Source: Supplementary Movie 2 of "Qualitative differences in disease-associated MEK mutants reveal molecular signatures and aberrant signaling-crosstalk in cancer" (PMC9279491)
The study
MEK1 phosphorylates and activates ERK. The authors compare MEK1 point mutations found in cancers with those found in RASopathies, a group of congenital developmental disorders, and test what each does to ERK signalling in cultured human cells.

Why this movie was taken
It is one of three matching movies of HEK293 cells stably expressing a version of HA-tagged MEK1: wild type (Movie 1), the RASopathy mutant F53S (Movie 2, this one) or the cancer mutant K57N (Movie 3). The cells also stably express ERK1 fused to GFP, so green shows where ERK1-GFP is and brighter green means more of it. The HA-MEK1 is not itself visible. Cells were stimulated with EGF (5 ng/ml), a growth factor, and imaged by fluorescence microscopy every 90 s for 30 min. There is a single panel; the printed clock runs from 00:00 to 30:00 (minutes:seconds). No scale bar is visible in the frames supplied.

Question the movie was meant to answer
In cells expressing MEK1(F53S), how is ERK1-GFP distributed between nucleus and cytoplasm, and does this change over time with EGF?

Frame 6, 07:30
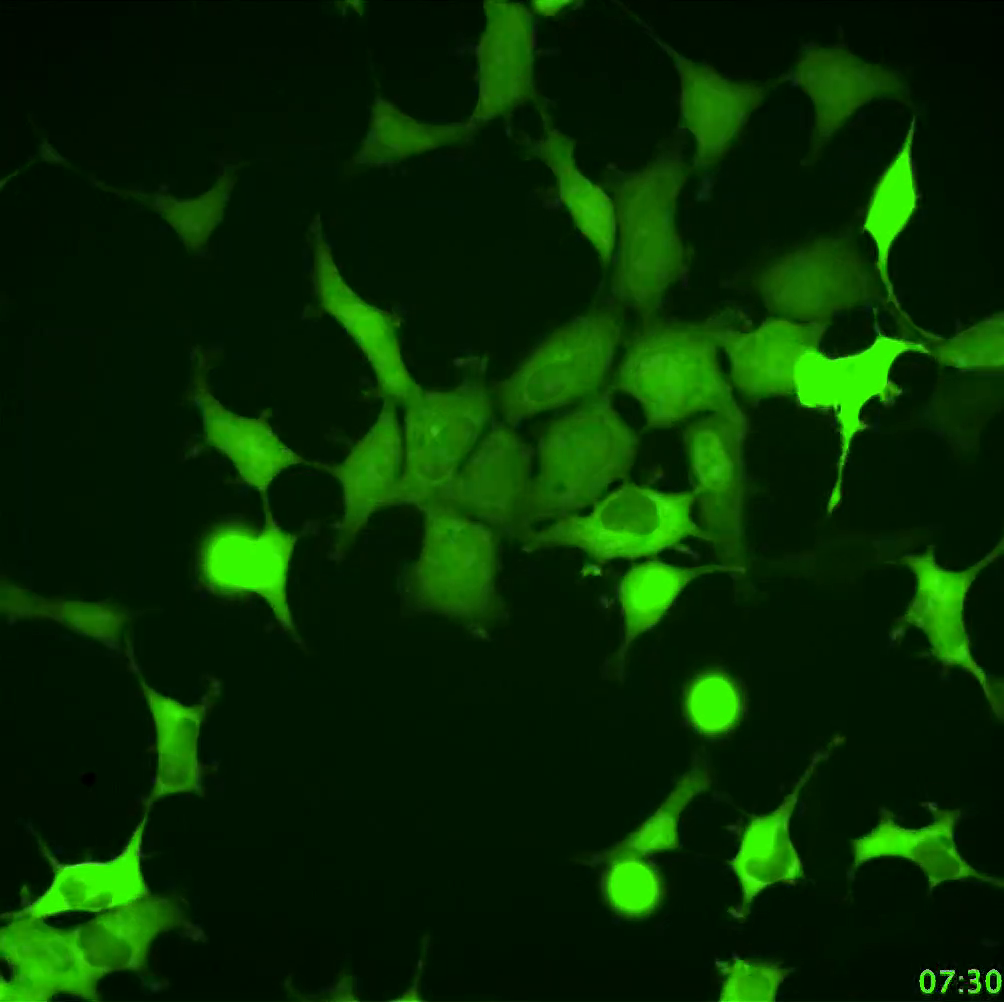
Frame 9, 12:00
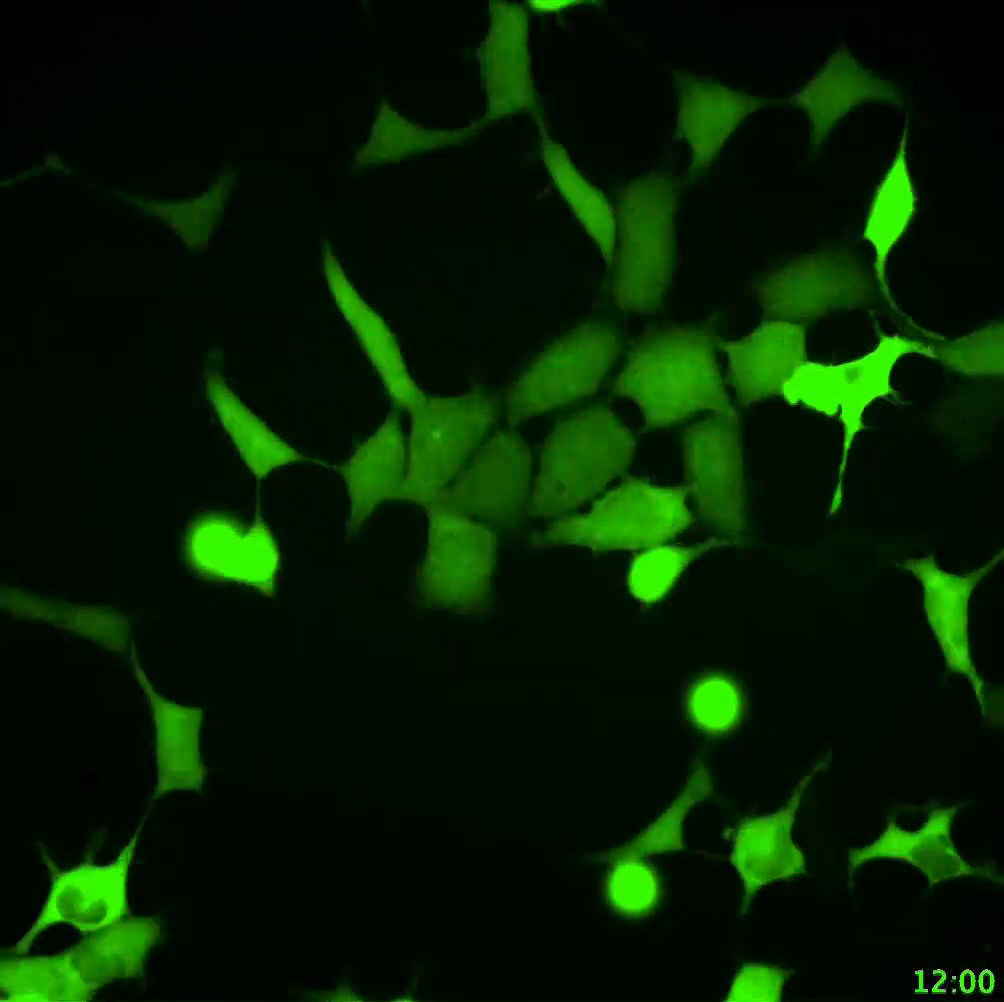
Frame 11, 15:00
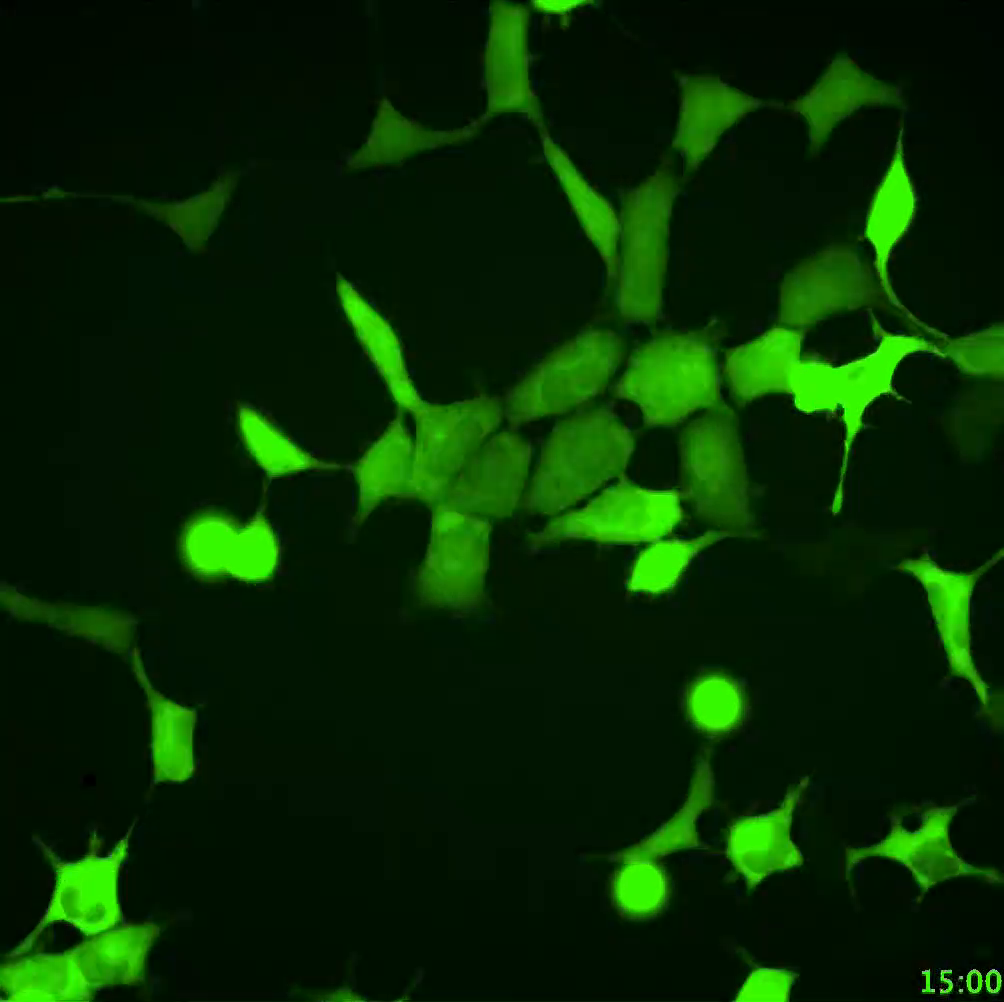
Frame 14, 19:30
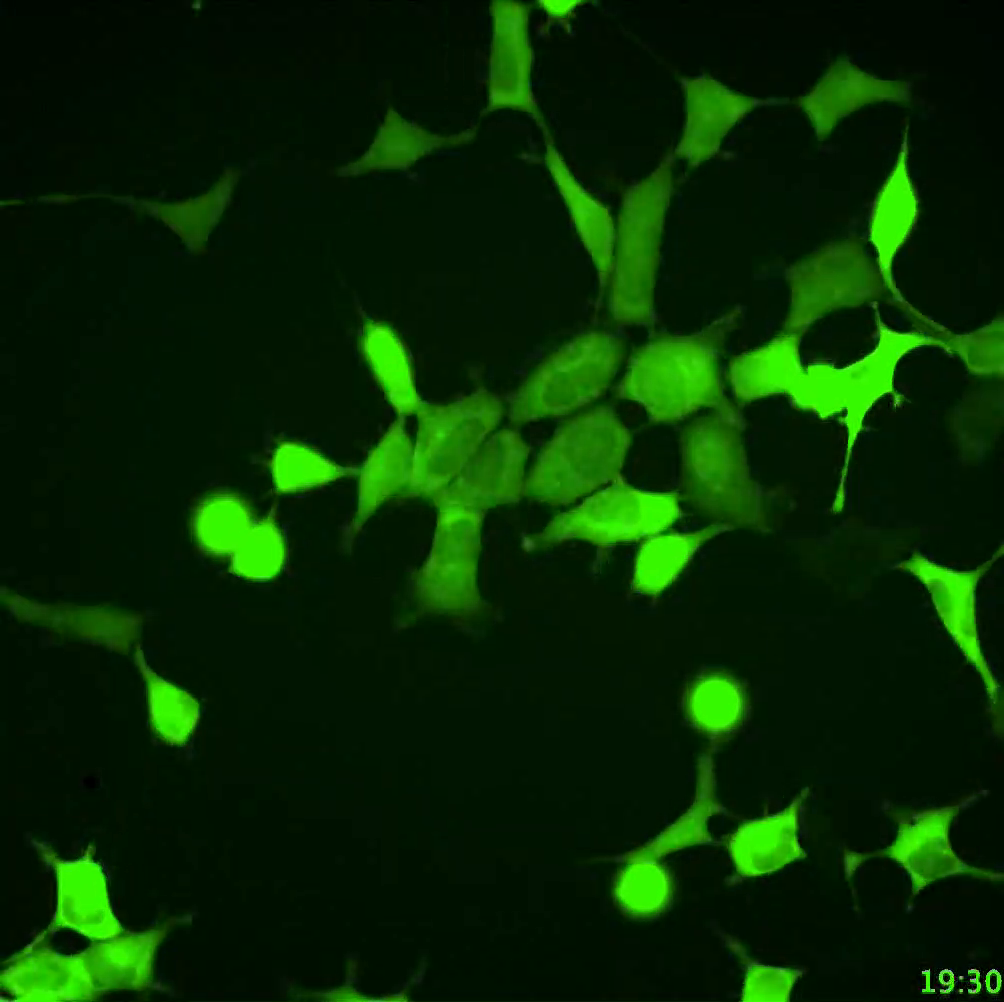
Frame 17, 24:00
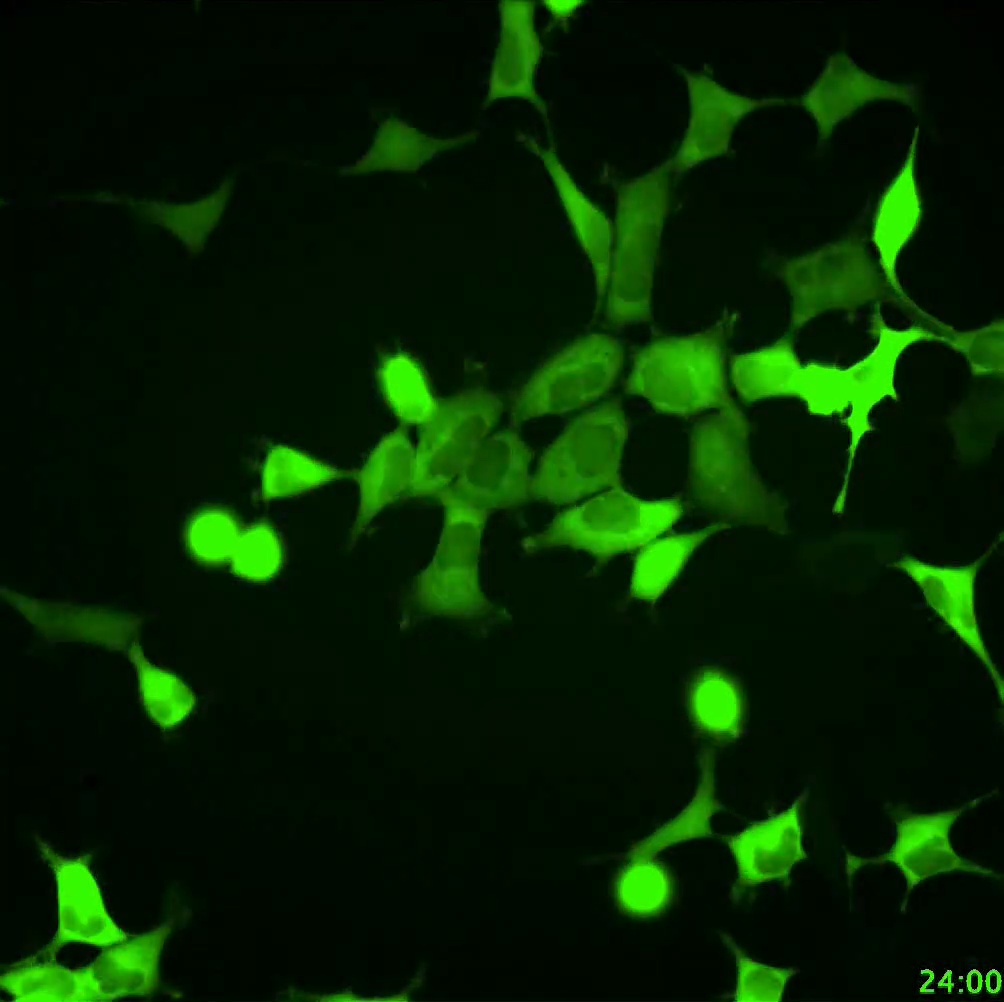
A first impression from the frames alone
F53S may prolong nuclear residence of ERK1 without changing resting exclusion or speed of entry. Seen here: nuclei start dark, fill between 04:30 and 07:30, and return gradually from about 15:00 to 30:00. The summary records similar start and entry in wild type, but exclusion again by 10:30-12:00. Inference: the mutant's excess output may matter mainly in the shut-off phase, when weak residual MEK activity competes with phosphatases, instead of at rest. Slower MEK inactivation, weaker re-anchoring of ERK by mutant MEK, or less feedback on RAF would each do this, and they predict different phospho-ERK curves. One field per genotype makes this only suggestive.

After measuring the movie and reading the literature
RASopathy MEK1 keeps ERK longer in nuclei
After EGF, the signalling protein ERK enters the nucleus in cells with normal MEK1 and with the F53S mutant, but stays about 15 minutes in mutant cells against about 4 in most normal ones; the authors already report and plot this.

Does the RASopathy mutant MEK1(F53S) hold ERK in the nucleus for longer after EGF? Yes in these cells, and the paper says so. Why it does is untested: it would need exit rates after a MEK inhibitor, which no movie shows. There is also only one field per genotype.

I followed eight flat cells in each movie, comparing nuclear with perinuclear ERK1-GFP. Both begin with dark nuclei that fill. Most wild-type nuclei are full by 6:00 and largely emptied by 10:30-12:00. F53S nuclei are mostly full by 7:30, stay so until about 13:30, and empty slowly and incompletely by 30:00. At 12:00 at least half of the rise remains in 8 of 8 F53S cells and 2 of 8 wild-type cells; relative to each cell's own rest the two groups do not overlap. Half-filled to half-emptied took 14.8 min in F53S (8 of 8) and 3.9 min in wild type (6 of 8). The other two wild-type cells never fell below half; counting them as longest, the duration test weakens to p=0.10. By eye they filled little. Focus loss, blur and ellipse placement cannot make the difference. Against the reader's wording, F53S here entered one frame later and was slightly more excluded at rest.

The source paper states that nuclear localisation was "markedly prolonged" in F53S cells and plots it over five experiments with equal rest and onset. Its stills show these same fields.

The mechanistic part is weaker. The reader proposed that the mutant matters mainly in shut-off, not at rest; blots show resting phospho-ERK already about five-fold wild type. At 5-20 min phospho-MEK in F53S is no higher than in wild type while phospho-ERK looks stronger (by eye). This speaks against slow MEK dephosphorylation and for more ERK phosphorylation per phospho-MEK. Normal exclusion at rest argues against a large anchoring defect.

Two facts go against reading nuclear stay as a copy of pathway strength. Wild-type phospho-ERK is still present at 20 min, after most nuclei emptied. K57N, the strongest mutant, gains only a brief EGF increment, gone by 10:30, in 6 of 8 cells. Uncoupling of GFP-ERK1 location from activity is known in fibroblasts (PMC4023404), and other active MEK variants did not change EGF-stimulated phospho-ERK in COS7 and HeLa cells (PMC6081382), so I claim nothing beyond F53S in these HEK293 cells.

A confirmed but published result with an untested cause.

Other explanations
1. Slower removal of MEK's activating phosphate: P-MEK in F53S is similar to or lower than wild type at 5-20 min and at hours, by eye. About 10%. Phosphate-independent basal activity belongs to the main explanation.
2. Weaker cytoplasmic anchoring or MEK-assisted export by the mutant: untested. Against: resting exclusion is normal in Fig. 4d and slightly stronger in this field, and nuclei re-empty. About 15%.
3. Less feedback on RAF: P-Raf1(S338) in F53S is not clearly raised at 2 h and later; no early P-Raf blot seen. About 5-10%.
4. Different retention on nuclear substrates or different nuclear phosphatases: untested; PMC4023404 shows localisation and activity can uncouple. About 10-15%.
5. Artefact of focus, ellipse placement, density or EGF timing: focus, blur and placement excluded as sole cause. EGF timing could give the one-frame entry lag, not an 11-min longer stay. The F53S field is denser and this cannot be resolved from one field; five experiments agree. About 5%.

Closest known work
PMC9279491 (source, opened): same movie, same finding. Left as new: nothing in the observation; only per-cell timing and counts.
PMC4023404 (passages opened): PDGF-stimulated fibroblasts with GFP-ERK1; translocation peaks within 10 min and decays while ERK activity hardly adapts. Same: transient nuclear ERK uncoupled from activity. Differs: no MEK mutant, other ligand and cell.
PMC6081382 (passages opened): intrinsically active MEK variants in COS7 and HeLa; basal P-ERK raised, no change after EGF up to 45 min and 2 h. Differs: other cells, no ERK localisation, and the opposite result on stimulated P-ERK, which speaks against generalising.
Not opened, search results only: PMC9189677, PMC8445601.

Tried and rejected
Defocus and synthetic blur, ellipse placement, repeated frames or clock mismatch, ERK1-GFP brightness, ring definition. My first duration p-value left out the 2 untimed wild-type cells; with them as longest it is 0.10, so I no longer rest on it and use the all-cell 12:00 comparison. Slower entry in F53S: one frame here, same onset in Fig. 4d, so not claimed. Saturated, rounded or very thin cells were not scored.

